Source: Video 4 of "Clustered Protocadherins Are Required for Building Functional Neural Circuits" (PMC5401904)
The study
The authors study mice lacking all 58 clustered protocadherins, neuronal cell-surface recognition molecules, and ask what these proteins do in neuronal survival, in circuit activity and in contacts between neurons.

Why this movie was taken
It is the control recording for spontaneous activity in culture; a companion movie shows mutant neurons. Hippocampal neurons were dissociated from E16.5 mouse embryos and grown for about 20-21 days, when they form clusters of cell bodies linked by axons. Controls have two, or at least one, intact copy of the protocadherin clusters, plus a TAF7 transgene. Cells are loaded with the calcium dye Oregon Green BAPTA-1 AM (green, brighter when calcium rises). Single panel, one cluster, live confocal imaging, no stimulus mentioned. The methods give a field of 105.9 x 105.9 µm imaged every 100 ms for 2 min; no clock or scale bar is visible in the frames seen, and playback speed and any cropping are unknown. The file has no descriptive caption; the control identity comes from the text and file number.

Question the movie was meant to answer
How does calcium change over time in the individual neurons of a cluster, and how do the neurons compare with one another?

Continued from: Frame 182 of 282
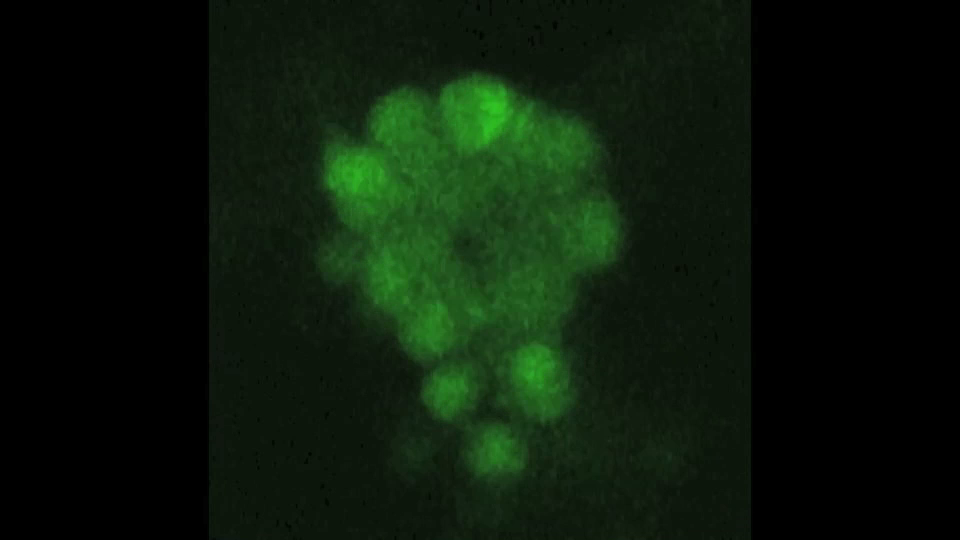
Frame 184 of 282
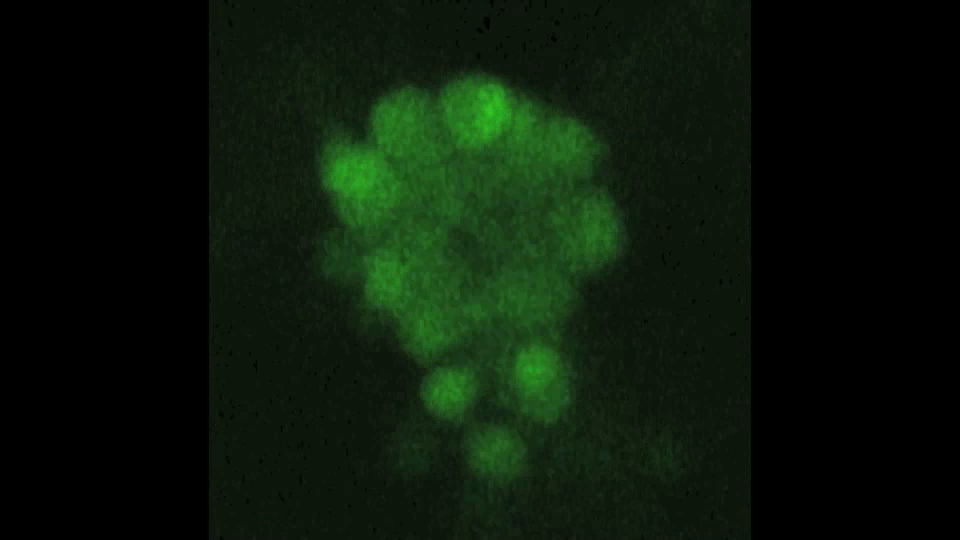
Calcium falls over two steps in the narrow-end group that had just risen. The soma between the lower flank and the narrow end drops from about 18% to 9% and then to rest; the farthest narrow-end cell from about 21% to 8% and then to rest; the right narrow-end cell and the dim cell outside the flank from about 14 to 17% to 4 or 5% and then close to rest.

Four separate cells share a one-frame rise and a graded decay, which is the shape of a calcium transient after a few spikes: channels open briefly, and buffers, pumps and exchangers then clear the load. Their closely matched decay suggests similar small loads and argues against a focus change.

The bright flank neuron, the lower flank neuron and the left narrow-end cell hardly change meanwhile. The group's firing therefore stayed within its own neighbourhood, and recurrent excitation did not carry it into the flank side of the cluster.

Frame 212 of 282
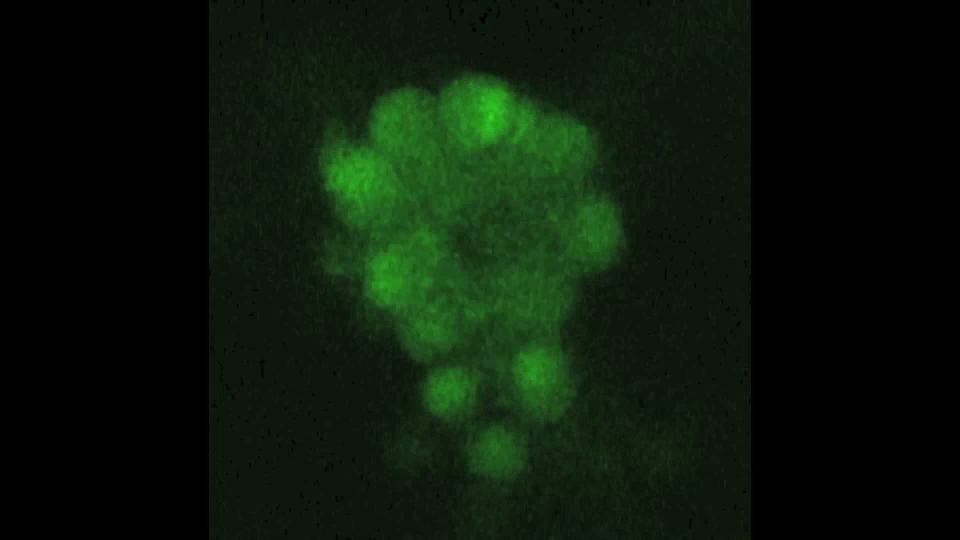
Neurons across the cluster show further brief transients in this interval, in changing combinations. The bright flank neuron rises by about 16% at frame 195 and keeps about 7% one frame later, with smaller gains in the bright rim and right narrow-end cells. The lower flank neuron and the soma just inside it rise weakly, by about 10%, at 197. At 205 the bright rim neuron and the soma between the lower flank and the narrow end, cells that are not neighbours, rise together by about 12 to 13%.

At 212 the lower flank neuron gains about 16% and the inner soma about 13%, while all other cells stay near rest. In most of the pair's earlier joint events, the inner soma dominated. This time the lower flank neuron rises at least as much, so it is a source of its own and not merely lit by its partner.

Near-simultaneous spiking, probably from shared input or a connection between the two, would admit calcium through voltage-gated channels in both. The irregular gaps between the pair's events suit spontaneous drive. Recruitment remains local.

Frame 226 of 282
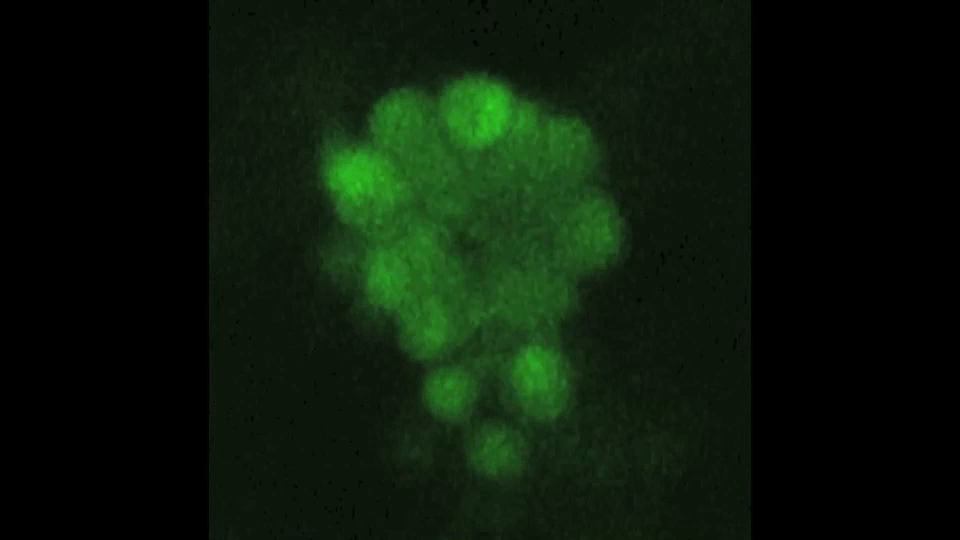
Three calcium events follow one another, and the last recruits more neurons than any before. At frame 220 the bright flank neuron rises by about 18%, together with the farthest narrow-end cell, the soma between the lower flank and the narrow end, and the right narrow-end cell. At 223 the inner soma and the lower flank neuron rise alone, the inner soma by nearly 40%.

At 226 both groups fire within one frame: the bright flank neuron, the body of the bright rim neuron, the lower flank neuron, the inner soma, the soma below them and the right narrow-end cell gain about 12 to 21%. The left and farthest narrow-end cells, the far-side rim neuron and the soma beside the bright flank neuron stay flat, so even this event covers about half of the resolved somata.

The sequence fits excitation building over a few frames until separate groups are recruited together, with voltage-gated channels and NMDA receptors admitting calcium. A shared input reaching both groups would look the same. The silent cells may be inhibited or poorly connected, and they show that this is not an overall change in light or focus.

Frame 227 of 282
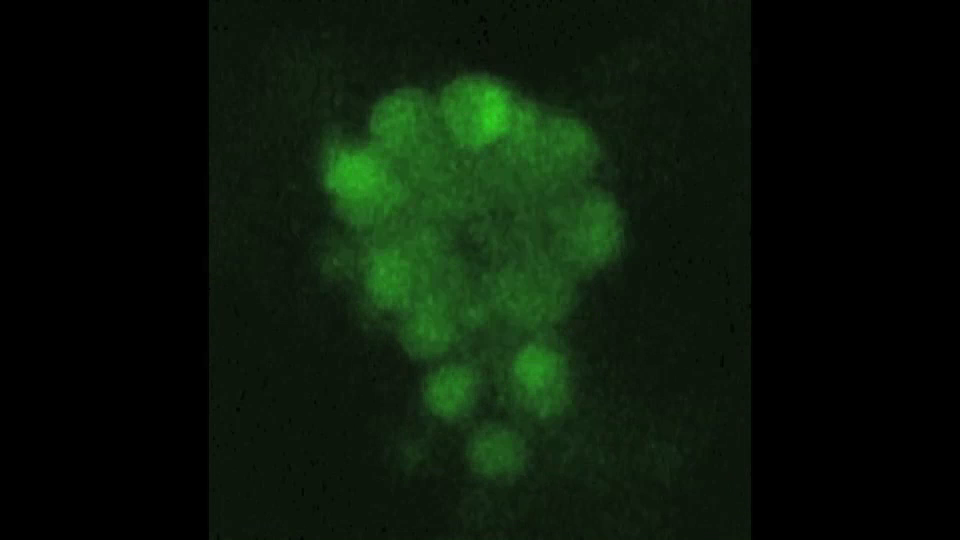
The shared calcium rise fades quickly, at a different pace in each cell. The inner soma falls from about 21% to 3% above rest and the body of the bright rim neuron from about 12% to 2%. The bright flank neuron, the lower flank neuron and the soma below it each keep about 5%, roughly a third of their rise, and the right narrow-end cell about 3 to 4%. The cells that had not joined stay level.

Graded loss in the very cells that rose fits clearance of a small calcium load after one or a few near-coincident spikes. The event therefore looks real but brief, and it did not grow into a sustained burst, perhaps because inhibition or synaptic depression stopped the recurrent excitation.

The bright rim neuron again behaves as two parts: its broad soma has emptied while its intense side holds about 8%. The nuclear envelope adds no measurable delay to calcium in cultured hippocampal neurons (PMC1950097), so an overlapping second cell, or a part loaded with more dye that clears calcium slowly, explains this better than a nucleus.

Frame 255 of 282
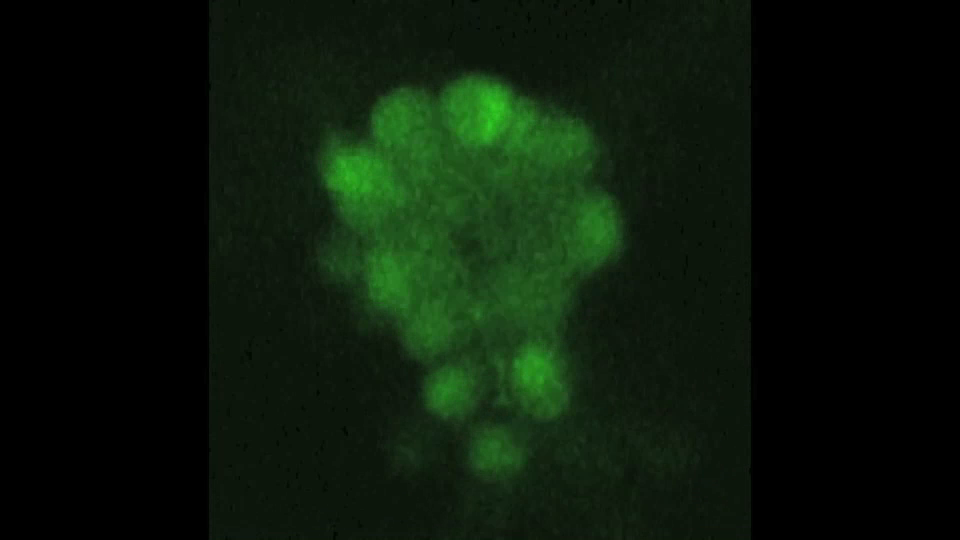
The soma between the lower flank neuron and the narrow end shows its largest calcium transient so far, after a long stretch with little activity. At frame 250 it brightens across its whole round body by about 30% in a single frame, keeps about 16% one frame later and 4% the next. The farthest narrow-end cell rises with it by about 17% and decays alongside, and the bright flank neuron gains about 9%. The lower flank neuron does not move.

These cells probably fired short spike trains on shared input, opening voltage-gated calcium channels; buffers, pumps and exchangers then cleared the calcium. The soma and the farthest cell also rose together at 182 and 220, so their partnership recurs as that of the flank pair does.

The flank pair itself rises at 254, by about 20% in the inner soma and 11% in the lower flank neuron. At 255 the far-side rim neuron and the right narrow-end cell rise by about 12 to 13%, as they did at 115. Three small groups thus fire in turn within six frames. This control cluster is active in local sets without visibly recruiting the whole, although subthreshold coupling would not show.

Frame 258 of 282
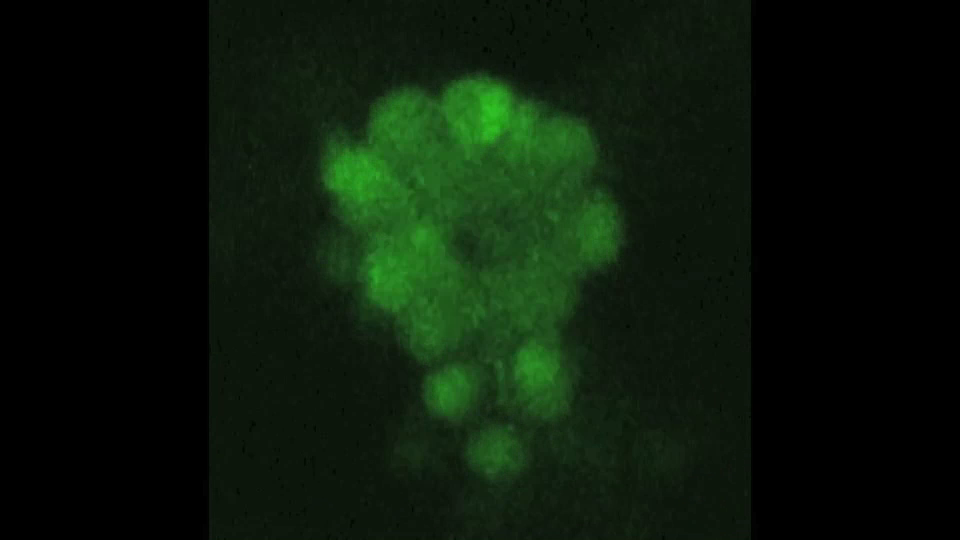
The lower flank neuron and the round soma just inside it raise their calcium together again, four frames after their previous joint rise. Both are near rest for two steps; in the last, the inner soma climbs by about 34% and the lower flank neuron by about 15%. A rise within one frame fits near-coincident spikes opening voltage-gated calcium channels in both cells. They have now done this clearly about eleven times since frame 107, at irregular gaps.

The core also lifts by about 11% and the body of the bright rim neuron by about 6%, perhaps from neurites or deeper cells driven by the same input. The bright flank neuron and the soma between the lower flank and the narrow end stay low. The far-side rim neuron and right narrow-end cell, active at 255, have come down in the earlier steps.

Neighbouring groups are thus active at different times, more like local drive than a cluster-wide burst. Shared input or a direct synapse between the pair is the probable cause, though gap junctions are not excluded.

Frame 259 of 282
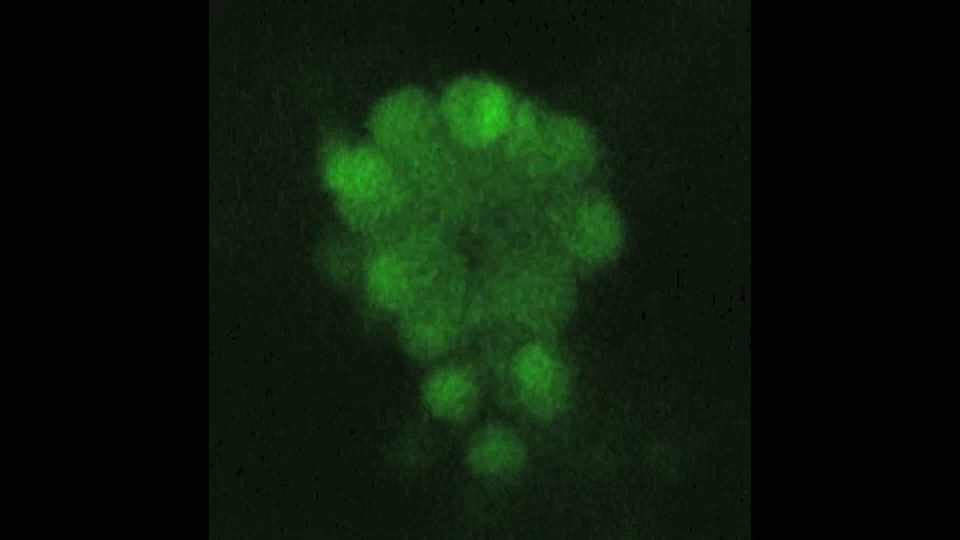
The round soma inside the lower flank neuron loses its calcium rise in this one step, from about 34% to 1% above rest, and sinks back into the core. The lower flank neuron keeps about 5%, a third of its rise, as a smaller bright zone. The core returns to rest, while the bright rim neuron holds a small residue. The bright flank neuron and the narrow-end cells stay level, so the loss is local and is not a dimming of the whole field.

If the pair fired one or a few spikes each, buffers, pumps and exchangers would remove a load of this size within a frame or two. The inner soma empties completely each time and its partner more slowly, a repeatable difference that points to two cells or compartments with different dye load or clearance.

A focus wobble would move the surrounding somata too, and they do not change. What joins the pair, whether common input, a synapse or a gap junction, cannot be read from calcium alone, and nothing spreads to the wider cluster.

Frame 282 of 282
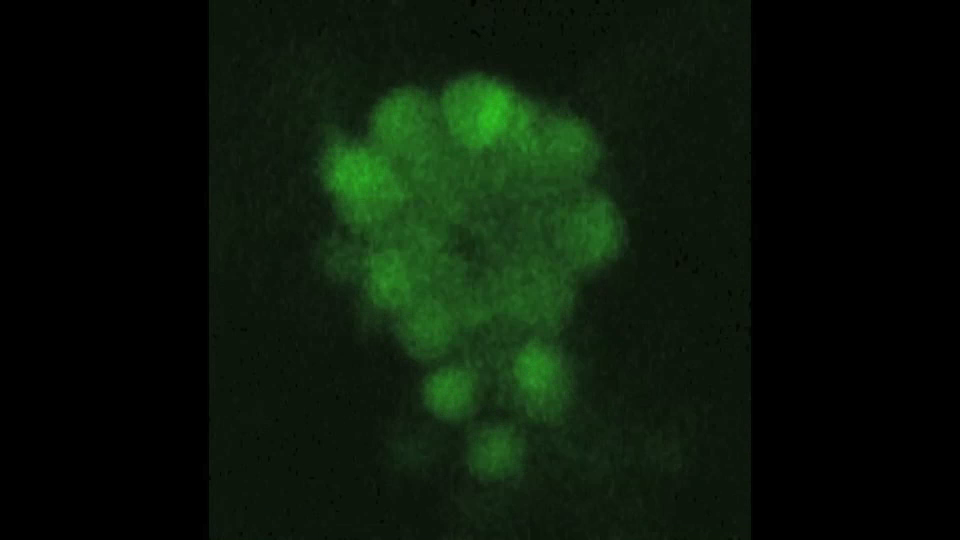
The control neurons end the recording in their quietest stretch. No soma shows a transient like those before: there is a weak shared lift at frame 271, and at 274 the left narrow-end cell rises by about 8%, with smaller gains in the right narrow-end cell and bright rim neuron. One frame before the end the core brightens by about 16% while nearly all somata stay flat, then returns to rest. That diffuse signal could be a volley in neurites or deeper cells, but it lacks a cell outline and remains uncertain.

The bright flank neuron, the lower flank pair and the soma between the lower flank and the narrow end stay near baseline. Resting signal is a few percent lower in most cells than early in the recording, as slow bleaching would produce, so calcium is not accumulating.

Over the stretch followed here, activity is frequent but brief and local: small, shifting groups fire for a frame or two, synaptic drive recruits some cells together, and inhibition or weak connections probably stop it from spreading. Weak coupling cannot be concluded, since subthreshold input and single spikes may be invisible to the dye, and the effect of protocadherins needs the mutant recording.

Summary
Control hippocampal neurons form a cluster in which somata ring a dimmer core, probably of neurites and deeper cells. In such cultures, recurrent excitation can trigger spikes, calcium enters through voltage-gated channels and NMDA receptors, and extrusion and buffering clear it while inhibition limits spread. Oregon Green BAPTA-1 reports the balance in each soma.

A title card ("WT", twice normal speed) fills frames 1-58; I followed frames 61-282. The frame interval is not stated, so times stay in frames. The neurons showed many brief transients, each rising within one frame and mostly gone in one to three. The bright flank neuron rose about fourteen times, most strongly at 67, 195, 220 and 226. The lower flank neuron and the soma inside it rose together at 107, 129, 151, 169, 173, 178, 212, 223, 226, 254 and 258. The soma between the lower flank and the narrow end rose about ten times, with its largest rise, about 30%, at 250. The broadest events, at 67, 115, 129, 182 and 226, reached at most about half of the resolved somata. Activity was sparse after 258.

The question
The movie answers most of it. Individual neurons differ clearly: some fire often, the far-side rim neuron and left narrow-end cell only about twice, and two rim somata never visibly. Lasting brightness is a separate matter, because loading, focus and resting calcium also set it. Neurons fire in small, shifting groups, partly together but never all at once. Rises confined to cell outlines, silent neighbours, repeated partnerships and the absence of matching downward swings argue against focus or compression. Event size in similar cultures scales with spike number (PMC9917029), so most events probably reflect few spikes. The companion mutant recording, measured the same way, shows five bursts that lift most of its cluster by about 40 to 90%; here the whole-cluster signal never rose above about 12%. That contrast fits protocadherins limiting synchrony, but one cluster of each cannot establish it.

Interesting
First, the lower flank neuron and the soma inside it rise together again and again, with the inner soma usually larger (about 29% on average against 12%) but the lower flank neuron at least as large at 212. They could share synaptic input, a direct synapse or gap junctions. Confidence is high that the activity is real and moderate that two cells are involved, since their light may mix. Paired patch recording with synaptic and gap-junction blockers would test this.

Second, the soma between the lower flank and the narrow end and the farthest narrow-end cell rise together at 182, 220 and 250, without the lower flank neuron next to the soma. Neighbours thus belong to different groups, suggesting selective wiring or effective inhibition. Confidence is moderate. Stimulating this soma while recording both, with and without GABA-A blockade, would help.

Third, the bright rim neuron's broad soma falls to about a third of its rise within one frame, while its intense side holds its rise and falls later. The right narrow-end cell shows a similar difference. An overlapping cell, or a part with more dye and slower clearance, could explain it. Confidence is moderate for two compartments, low for the cause. A z-stack with membrane and nuclear markers would decide.

